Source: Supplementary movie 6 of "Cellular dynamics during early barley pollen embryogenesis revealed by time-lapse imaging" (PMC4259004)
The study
The authors isolate immature barley pollen (winter cv. Igri), give it a treatment that can switch it towards embryo formation (anthers in 0.4 M mannitol at 25°C for 1 day, then 4°C for 1 day), culture it, and follow single grains for up to 15 days to sort their responses into types.

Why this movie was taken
It is the example of one response type, called type VI. The pollen is transgenic and carries GFP with an SV40 nuclear localization signal under the maize UBIQUITIN1 promoter, so green marks nuclei. Single panel, confocal microscope, 488 nm excitation. In the study, Z-stacks of 9 images (1.5–4 µm spacing) were taken every 3 min, starting on transfer to KBP medium. No clock or scale bar is visible in the two frames checked; start time unknown.

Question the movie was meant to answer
What do the nuclei of this pollen grain do over time in culture, in number, size, position and brightness?

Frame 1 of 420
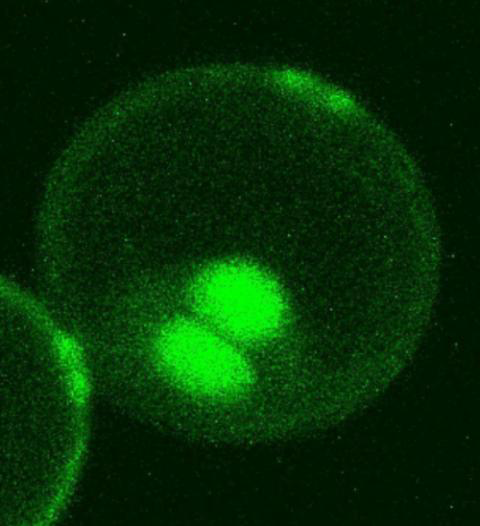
This is a young barley pollen grain, a haploid product of meiosis inside a tough wall. Normally an asymmetric mitosis gives a small generative cell, which later makes two sperm, and a large vegetative cell, which stops dividing, stores starch and grows the pollen tube. Starvation in mannitol followed by cold can divert some immature grains into repeated division and embryo formation. The experiment asks which course these nuclei take: resting, dividing, fusing, differentiating or degenerating. The GFP is imported into nuclei, so it reports an intact envelope and active import; in mitosis it should spill into the cytoplasm.

The grain is already binucleate. Two nuclei of similar size and strong signal sit with flattened faces together, probably soon after a division, in a faintly labelled cytoplasmic pocket. The dark gap between them could hold a membrane or thin wall, but the marker cannot show one. The dark interior is probably a large vacuole pressing the remaining cytoplasm against the wall. The paired bright patches on the rim probably mark the edges of the germination pore, with the nuclei roughly opposite, where grass pollen typically divides. Their similarity leaves open whether the division was symmetric, or asymmetric with fates not yet distinct.

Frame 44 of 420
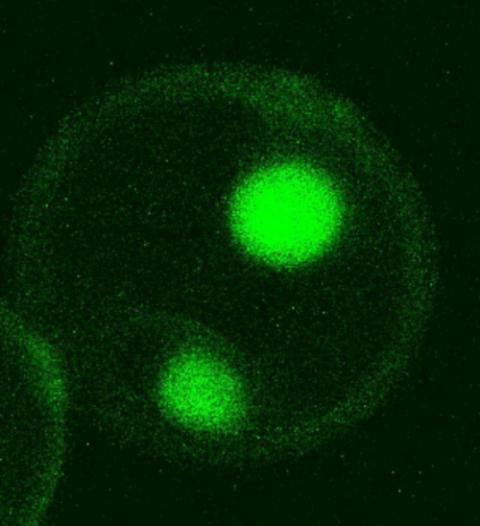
The two sister nuclei are taking on different identities, which favours an asymmetric first pollen mitosis over the symmetric alternative left open earlier. The inner nucleus rounds up, enlarges from about 9 to 10.5 µm (40 µm grain assumed) and stays saturated with GFP, as expected of a vegetative nucleus importing protein from a large cytoplasm. Its sister is already dimmer by frame 8, then becomes more compact and stays near the wall. A faint dome now outlines the cytoplasm around it, probably a generative cell. If the two compartments are separate, a smaller or less active cytoplasm could supply less reporter, though its depth in the stack may contribute to the dimming.

The vegetative-like nucleus spends most of this time swinging from side to side around its sister, never more than about 12 µm away, as if still held there. It is beside its sister, on the side away from the presumed pore, as late as frame 43. It then leaves abruptly, covering about 10 µm toward the presumed pore in one frame (over 3 µm/min if frames are 3 min apart). Such transport probably uses cytoskeleton-lined cytoplasmic strands. The grain also widens slightly, perhaps by taking up water after leaving mannitol. Neither nucleus releases its GFP, so there is no sign of a new mitosis.

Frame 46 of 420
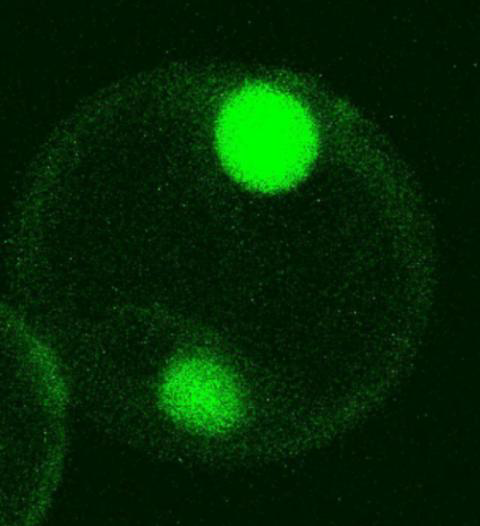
The vegetative-like nucleus completes its crossing and reaches the cortical cytoplasm at the far wall, near the presumed pore, while its sister stays put in its domed pocket. Most of the distance is covered in the first of these two steps. The nucleus then slows and changes shape, from slightly flattened along the wall to slightly elongated toward it. If each frame is 3 min and the grain about 40 µm wide, the fast step is roughly 2 µm/min. That favours directed transport over diffusion, probably along actin or microtubules. Pulling by the cytoskeleton could also explain the reshaping, as could contact with the wall and vacuole, or rotation.

In normal grass pollen the vegetative nucleus likewise moves away from the generative cell, toward the pore, after the first mitosis. This journey therefore fits ordinary pollen polarity and does not yet show an embryogenic switch. Both nuclei retain GFP, so their envelopes appear intact.

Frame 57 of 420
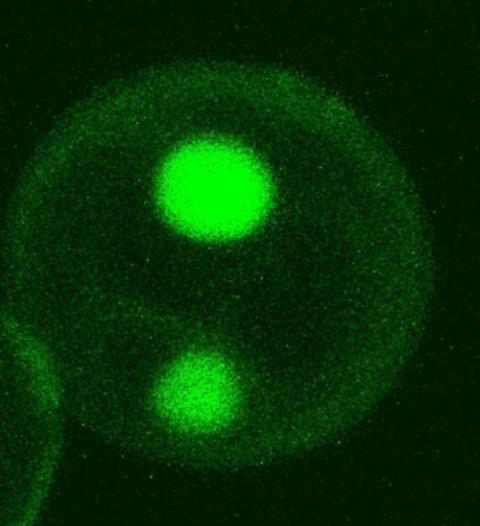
The vegetative-like nucleus does not stay at the wall: it fades abruptly at frame 47, strengthens again at frames 49–50, then fades away and is gone at frames 55–56. It has probably moved in depth along the curved cortex, out of the imaged slices. At frame 57 it is back as one saturated nucleus, closer to the middle of the grain's outline. The grain's cytoplasm, the neighbouring grain and the background all brighten in that same frame, so the imaged depth or the settings probably changed. The sudden return therefore gives no speed for the nucleus. Its new position may be cortical cytoplasm above or below the vacuole, not the vacuole's centre.

A mitosis is unlikely: the cytoplasm does not brighten while the nucleus fades, and one nucleus returns, not two. The stronger, broader peripheral cytoplasm at frame 57 is shared with the neighbour, so I would not read it as GFP leakage.

The sister nucleus holds its place and signal, consistent with a generative cell anchored to the wall. Only the vegetative-like nucleus roams, probably carried by the cytoskeleton.

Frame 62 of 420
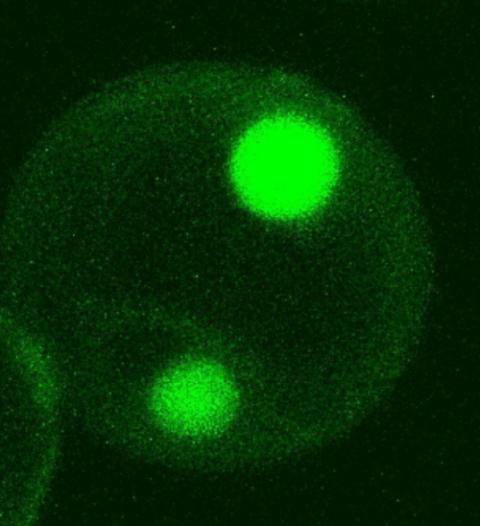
The vegetative-like nucleus is still migrating, and it changes course. It first moves outward from its inner position to the wall, drifting to one side. After frame 59 it reverses and runs along the wall the other way, ending near the presumed pore again. It remains a single intact nucleus and the cytoplasm gains no further GFP, which fits an earlier disappearance in depth and not a division.

Assuming 3 min per frame and a grain 40 µm wide, it travels about 0.9–1.4 µm/min throughout. Steady progress on each leg favours cytoskeletal transport over diffusion. The turn could be a switch between motors or tracks, or cytoplasm streaming around the vacuole; bare GFP cannot separate these. The nucleus is slightly flattened along the wall, then rounds up as it moves on, probably because squeezing by the vacuole or pulling eases.

The sister nucleus stays under its faint dome, as an anchored generative cell would. The roaming nucleus seems not to be fixed to any one site yet.

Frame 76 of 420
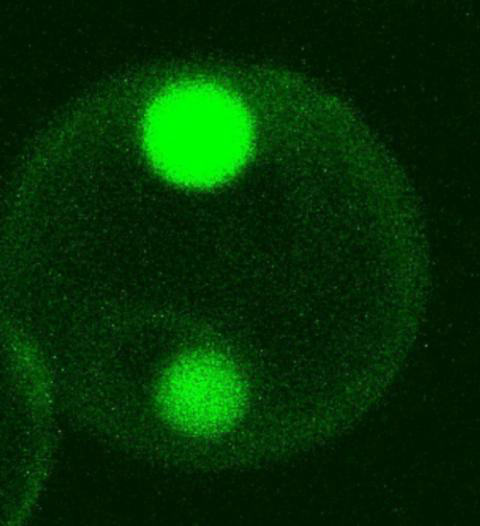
The vegetative-like nucleus now shuttles back and forth in the cortical cytoplasm along the wall facing away from its sister, so no site holds it yet. It drifts one way until frame 65, then reverses direction almost every frame or two. Single jumps cover up to about 5 µm at frames 66–67 and again at 69–70. It then runs about 7 µm from frame 74 to 76 and ends almost directly opposite its sister. If the grain is 40 µm wide and frames are 3 min apart, the fastest steps reach about 1.8 µm/min and the last run about 1.1 µm/min.

These bursts and reversals argue against steady transport along one track: opposing pulls from cytoskeletal tracks, or shifting cytoplasmic streams, now seem more likely. Its wall-facing side flattens at times and rounds up by frame 76, suggesting brief squeezing or pulling.

The sister nucleus stays beneath its dome, changing only slightly in outline, probably by tilting or deforming. Both nuclei keep their size and GFP, so neither shows signs of entering mitosis.

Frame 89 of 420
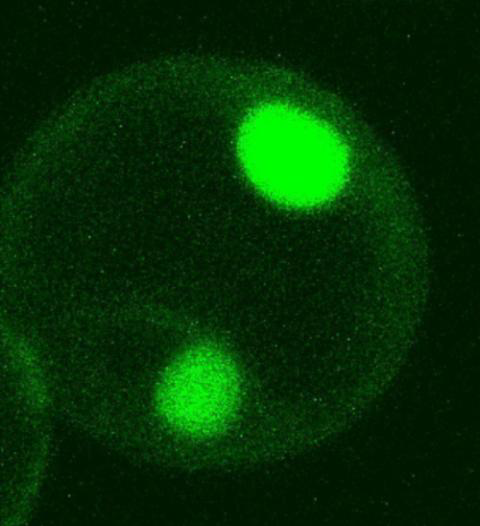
The vegetative-like nucleus keeps roaming the cortical cytoplasm in a two-steps-forward, one-step-back pattern. By frame 89 it has passed the spot opposite its sister and lies further along the wall, on the side away from the neighbouring grain. It first steps the other way and dips inward at frames 77–78, then makes a fast run of about 10 µm by frame 80. It falls back at frame 81, goes forward to 84, back again at 87, and forward once more. On the same scale assumptions, both the runs and the retreats reach about 1.4 µm/min, so the two directions are equally fast. This supports opposing pulls or shifting streams; net progress of about 9 µm along the wall reflects more time going one way than the other.

The nucleus is rounder when away from the wall at frames 77–78, but its wall-facing side is flattened in most later positions, which suggests squeezing between vacuole and cortex, or cytoskeletal pulling.

The sister nucleus stays anchored at the edge of its dome, becoming slightly longer toward the grain interior, probably by tilting or deforming. Neither nucleus loses its GFP, and the cytoplasm does not brighten, so there is no sign of mitosis.

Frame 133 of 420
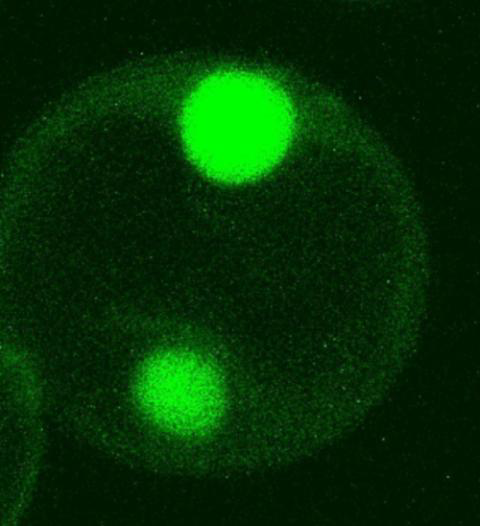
The vegetative-like nucleus is still unanchored, and the net advance along the wall I described at frame 89 does not last. It keeps shuttling through frame 96, with one jump of about 6 µm at frames 95–96 (40 µm grain assumed). It shrinks in outline at frames 98–104, partly recovers, then turns dim and soft-edged at frames 110–115. At frame 116 it is back at full signal, and by frame 118 it lies almost opposite its sister. It retreats about 9 µm along the wall by frame 126, dimming briefly at frame 120, and returns by frame 133. Such shuttling without lasting progress fits opposing cytoskeletal pulls or reversing cytoplasmic streams.

The repeated fading is most likely excursions in depth along the curved cortex, leaving only the nucleus's edge in the imaged slices. The sister keeps its signal throughout, which argues against bleaching or a whole-grain focus shift, and the cytoplasm gains no GFP, which argues against envelope breakdown.

The nucleus rounds up by frame 133 in a cytoplasmic wedge at the wall, so squeezing has probably eased. The sister also becomes rounder but stays beneath its dome. Two intact nuclei persist, with no sign of mitosis, fusion or degeneration.

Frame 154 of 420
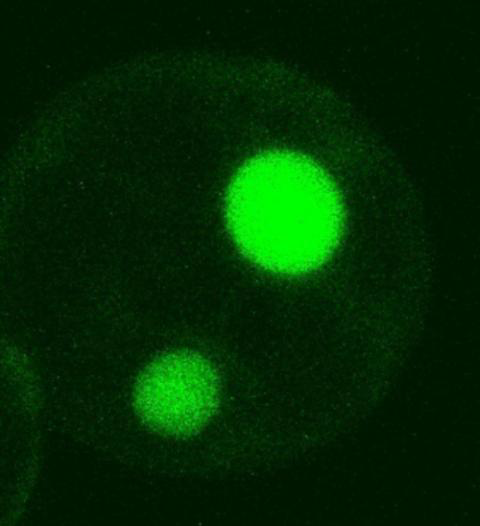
The vegetative-like nucleus now leaves the wall opposite its sister, which still fits shuttling driven by opposing cytoskeletal pulls or reversing streams. It works its way along the wall in uneven steps until frame 142, turns back, and jumps about 7 µm between frames 143 and 144. It wavers there until frame 153, then makes a second jump of about 7 µm inward along the grain's flank by frame 154. On the same scale assumptions each jump runs at about 2.3 µm/min, as fast as the first crossing of the grain.

The nucleus, flattened along the wall at frame 137, is slightly elongated along its path by frame 154, as pulling or released squeezing would cause. It probably still rides in curved cortical cytoplasm, though a strand crossing the vacuole is possible. Its outline changes by only a few per cent, so growth is not established.

The run brings the nuclei closer, about 19 µm apart instead of 24, but one such excursion does not show attraction or approaching fusion. The sister stays anchored and rounder. It dims at frame 138 in the same step as the cytoplasm, the neighbouring grain and the background, so this is a change in imaging and not loss of its GFP. Neither nucleus shows signs of mitosis.

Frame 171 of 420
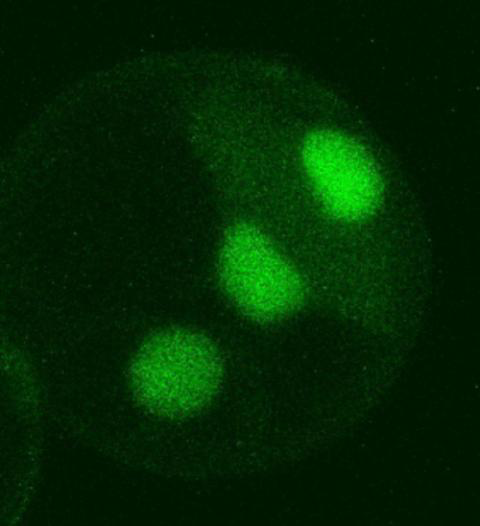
The vegetative-like nucleus divides, the clearest sign so far that this grain has left the ordinary pollen path, in which that nucleus stays arrested in G1 [PMC3747321]. It moves inward by about 5 µm, comes back, and is still intact at frame 164. At frame 165 it begins to leak, with a soft halo around it, and at frame 166 its envelope has opened: only a broad, faint haze is left. Two faint new nuclei are importing GFP again by frame 169 and are bright by 171. From first leak to renewed import takes about 12 min, and about 18 min to bright nuclei, if frames are 3 min apart.

The released GFP also brightens the peripheral cytoplasm around the grain, but the domed pocket around the sister gains far less. With the sister nucleus keeping most of its GFP, this supports a separate generative cell that is not synchronised with the vegetative one.

The daughters lie about 12 µm apart (40 µm grain assumed), flattened across their line of separation like telophase nuclei. A phragmoplast may be building a wall in the cytoplasm between them, but this marker cannot show it.

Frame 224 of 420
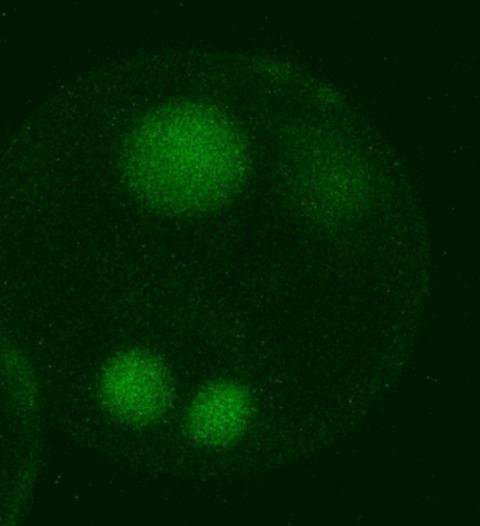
The generative-like nucleus now divides too, so both lineages have left rest and the grain holds four nuclei. It dims gradually until frame 175, then at frame 176 its GFP has spread into a broad haze, as when the envelope opens in mitosis. By frames 184–185 two smaller nuclei have re-formed there, about 25 min later if frames are 3 min apart and only some 30 min behind the vegetative-like division. The haze stays within its domed pocket while the outer cytoplasm gains nothing, good evidence for a separate generative cell. Generative division normally yields sperm, so alone it would not show an embryogenic switch; these daughters' fate is still open. They touch until frame 206, then move apart and brighten, probably by renewed import.

The vegetative-like daughters come side by side by frame 173, part at 177–178, then overlap at frames 181–189 and again at 194–198, with a clear separation at frame 192 between. From frame 200 they can be told apart again, so they were sliding past each other in depth and did not fuse. One then swells to about 11 µm (40 µm grain assumed) and dims, perhaps as growth dilutes its GFP. Its partner fades from about frame 188 to a blur, which could mean movement out of the imaged slices or GFP loss; degeneration is not established.

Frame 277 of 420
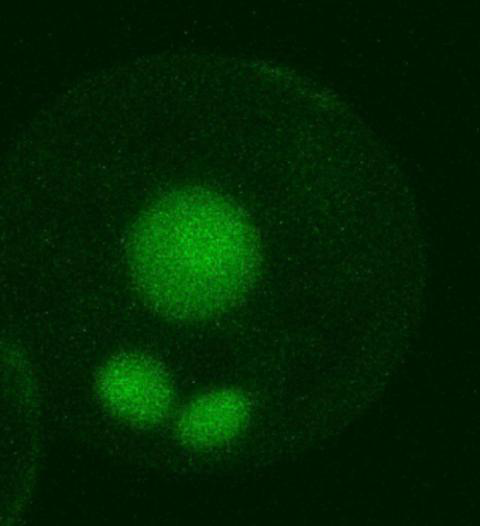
The large vegetative-like nucleus leaves the wall and comes to rest well inside the grain, near the generative-like pair. It stays put until frame 233, travels about 11 µm inward by frame 251 (roughly 0.2 µm/min on the earlier assumptions), slips back slightly, then barely moves from frame 259. Such stillness contrasts with the earlier shuttling and suggests balanced cytoskeletal anchoring. In other embryogenic pollen, strands hold a central nucleus before division, but here its depth is unknown.

The nucleus is now about 12 µm across and brighter, so GFP import probably keeps up with growth, which could include DNA replication. Its partner's blur almost disappears while remaining apart from it, so fusion between them is not visible; drift out of the slices or loss of GFP both remain possible.

The generative-like daughters overlap at frame 233 but are separate at frame 242, so they did not fuse. They become oval and lie almost touching, perhaps constrained by their shared pocket.

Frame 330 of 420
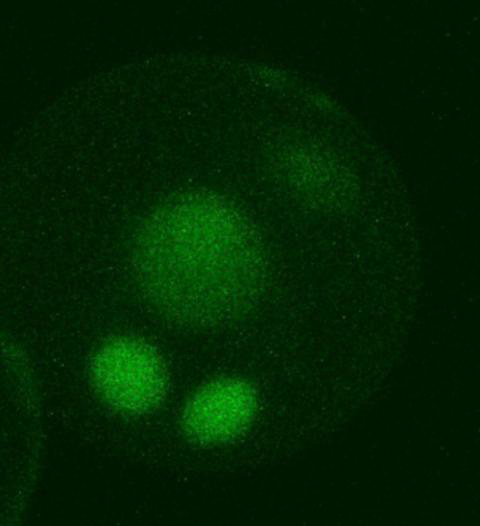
The fourth nucleus comes back into view, so the vegetative-like partner that faded earlier probably survived rather than degenerated or fused. From about frame 318 it strengthens as a broad, soft patch beneath the presumed pore, well apart from the large nucleus. It is most likely drifting in depth toward the imaged slices, although renewed GFP import could contribute.

The large vegetative-like nucleus barely moves but steadily dims by about a third and softens at its edge. The generative-like nuclei stay bright, which argues against general bleaching, and the cytoplasm gains no obvious GFP, which argues against envelope opening. It may be sinking out of the slices as its partner rises, perhaps because the cytoplasm turns or the focus shifts; falling import or faster GFP turnover is also possible.

The generative-like daughters move slightly apart by frame 295, then hold that spacing as separate, mostly rounder nuclei. A wall or cytoplasm may lie between them, but this marker cannot show which. No nucleus divides or fuses visibly here.

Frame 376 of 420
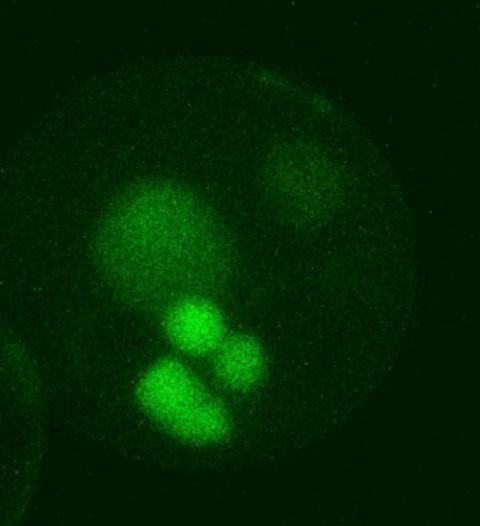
Both generative-like nuclei divide again, in step, so this lineage goes beyond the usual two sperm, which normally do not divide. That strengthens the case for a developmental switch, though it does not show that an embryo will form. Both are intact at frame 345 and both envelopes have opened at frame 346. New nuclei take shape at frame 350 and are sharp by 351, so envelope opening lasts about 12–15 min if frames are 3 min apart. Four nuclei follow, two outer and two overlapping inner ones, bringing the grain to six.

The released GFP forms two hazes that run together by frames 348–349 but do not spread into the rest of the grain. This and the synchrony suggest a shared generative cytoplasm, though overlap in depth or closely matched cell cycles remain possible. A dark gap separates inner and outer pairs; if the two spindles lay side by side, each pair may combine daughters of different parents, but sisterhood is unresolved. The inner pair separates by frame 376, while the outer pair still overlaps. All four brighten as import resumes.

The large vegetative-like nucleus moves slightly away and stays intact, so the lineages remain unsynchronised. Its partner brightens until frame 345, then fades in place, consistent with small depth shifts, although changing GFP content remains possible.

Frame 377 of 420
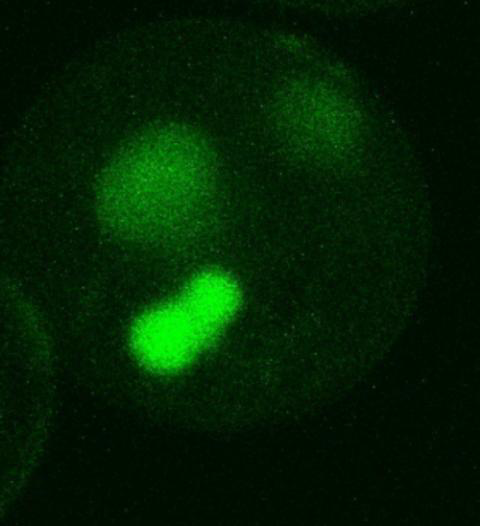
The generative-derived nuclei now look like two overlapping bodies instead of four, but this is probably a change in how the cluster is seen, not a loss or fusion of nuclei. The grain, its pore and its neighbour all shift at once and another grain enters the view, so the recording was probably interrupted or repositioned, and the real gap may exceed 3 min. If the grain also tilted, nuclei that lay side by side would now stack in depth. Overlap would help explain the larger, saturated lower body, although the background darkens while the nuclei brighten, so the imaging settings changed too.

Fusion during an unseen gap, or a nucleus leaving the imaged slices, cannot be excluded; later separation would support stacking. I would still count six nuclei provisionally.

The two vegetative-like nuclei keep their arrangement. The large one is sharper and slightly smaller, and its partner brighter, as a new focal depth would produce. Neither shows signs of mitosis.

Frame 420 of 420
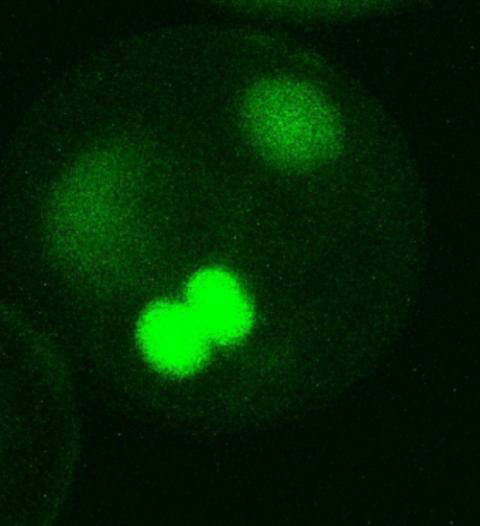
The grain ends with both lineages multiplied and still in separate groups, and no further mitosis is visible. The generative-derived cluster probably still holds four nuclei. Its two bodies repeatedly change from round to oblong, often within 3–6 min: both at frame 384, the lower at 406, the upper again at 420. The upper body shows two lobes at frames 380 and 408–409, and the cluster's outline shrinks by about a fifth when both bodies round up at 413–414. Two nuclei stacked in each body and tumbling or sliding past each other would do this, which supports the stacking I proposed. Four are never resolved at once, however, so deformation of two fused nuclei remains possible.

The large vegetative-like nucleus drifts toward the wall, fastest after frame 413, and fades, while its partner about doubles in brightness and sharpens beneath the presumed pore. This resembles their earlier exchange and again favours opposite depth shifts, though differing import could contribute.

Six nuclei is therefore the best count. Division of both lineages shows departure from normal pollen development, but the intact outline and absent wall marker leave an embryo unproven.

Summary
A barley microspore's asymmetric mitosis normally gives an arrested vegetative cell and a generative cell that makes two sperm; stress can release such grains into repeated division. Nuclear-imported GFP reports envelope integrity here. Times assume 3 min per frame from the movie's start and are least certain after frame 377, where the recording was probably interrupted.

The grain begins with two similar nuclei. By frame 44 (about 2 h) they differ: one is large and bright, the other compact under a dome, so I infer vegetative and generative identities. The vegetative-like nucleus swings around its sister until frame 43, then shuttles through the cytoplasm in bursts of up to about 2–3 µm/min, probably moved by the cytoskeleton, while its sister stays anchored.

The vegetative-like nucleus divides at frames 165–171 (8.2–8.5 h), and the generative-like nucleus follows at 176–185 (8.8–9.2 h). One vegetative-like daughter enlarges and moves inward. The generative-like pair divides again, in step, at frames 346–351 (17.3–17.5 h), giving four smaller nuclei. By frame 420 (21 h) both lineages remain in separate groups, probably six nuclei. Division of both lineages is one of the described routes to multinucleate pollen [PMC3747321], but embryo formation is not shown.

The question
The movie answers this partly. Number is clear from two (frame 1) to four (frames 169–185), and six are supported at frames 351–376. From frame 377 the bright cluster shows only two overlapping bodies, after the probable interruption. Their rapid changes of shape suggest two nuclei stacked in each, but late fusion or loss cannot be excluded.

Size changes are visible: the vegetative-like nucleus grows early (by frame 62) and then changes little until mitosis, each division gives smaller daughters, and one daughter enlarges (277). Position is clear in outline, roaming versus anchored (44–154), but not in depth. Brightness reliably marks mitosis when GFP spreads (166, 176, 346). Slower fading and recovery (312–420) mix depth with reporter level, and imaging changed abruptly at frames 57, 138 and 377.

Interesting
1. The two lineages first divide about 30 min apart after 8 h at rest, then part: only the generative-like one visibly divides again, about 8.5 h later. A shared trigger followed by separate cycle control could explain this, but one grain could show it by chance. In other barley cultures, repeated generative division forms a small-cell domain linked to wall rupture [PMC3747321]; this cluster could be its start, which is a guess. Many grains with a cell-cycle reporter and a membrane marker would test it.

2. One vegetative-like daughter swells to about 11–12 µm, while its partner looks smaller or lies out of focus. Extra DNA replication is possible; fusion seems less likely because the partner apparently returns. Confidence is low. A histone reporter with calibrated DNA content and full-depth stacks would distinguish these.

3. Early on the vegetative-like nucleus is brighter (62, 154); by frame 345 the generative-derived nuclei are about twice as bright as the large vegetative-like one, and they brighten further after their division. This reversal precedes the imaging change at 377, but its cause is uncertain: promoter activity, import, growth dilution or depth. Ratioing GFP to a constitutive nuclear marker across the whole grain, with photobleaching to measure import, would test it.

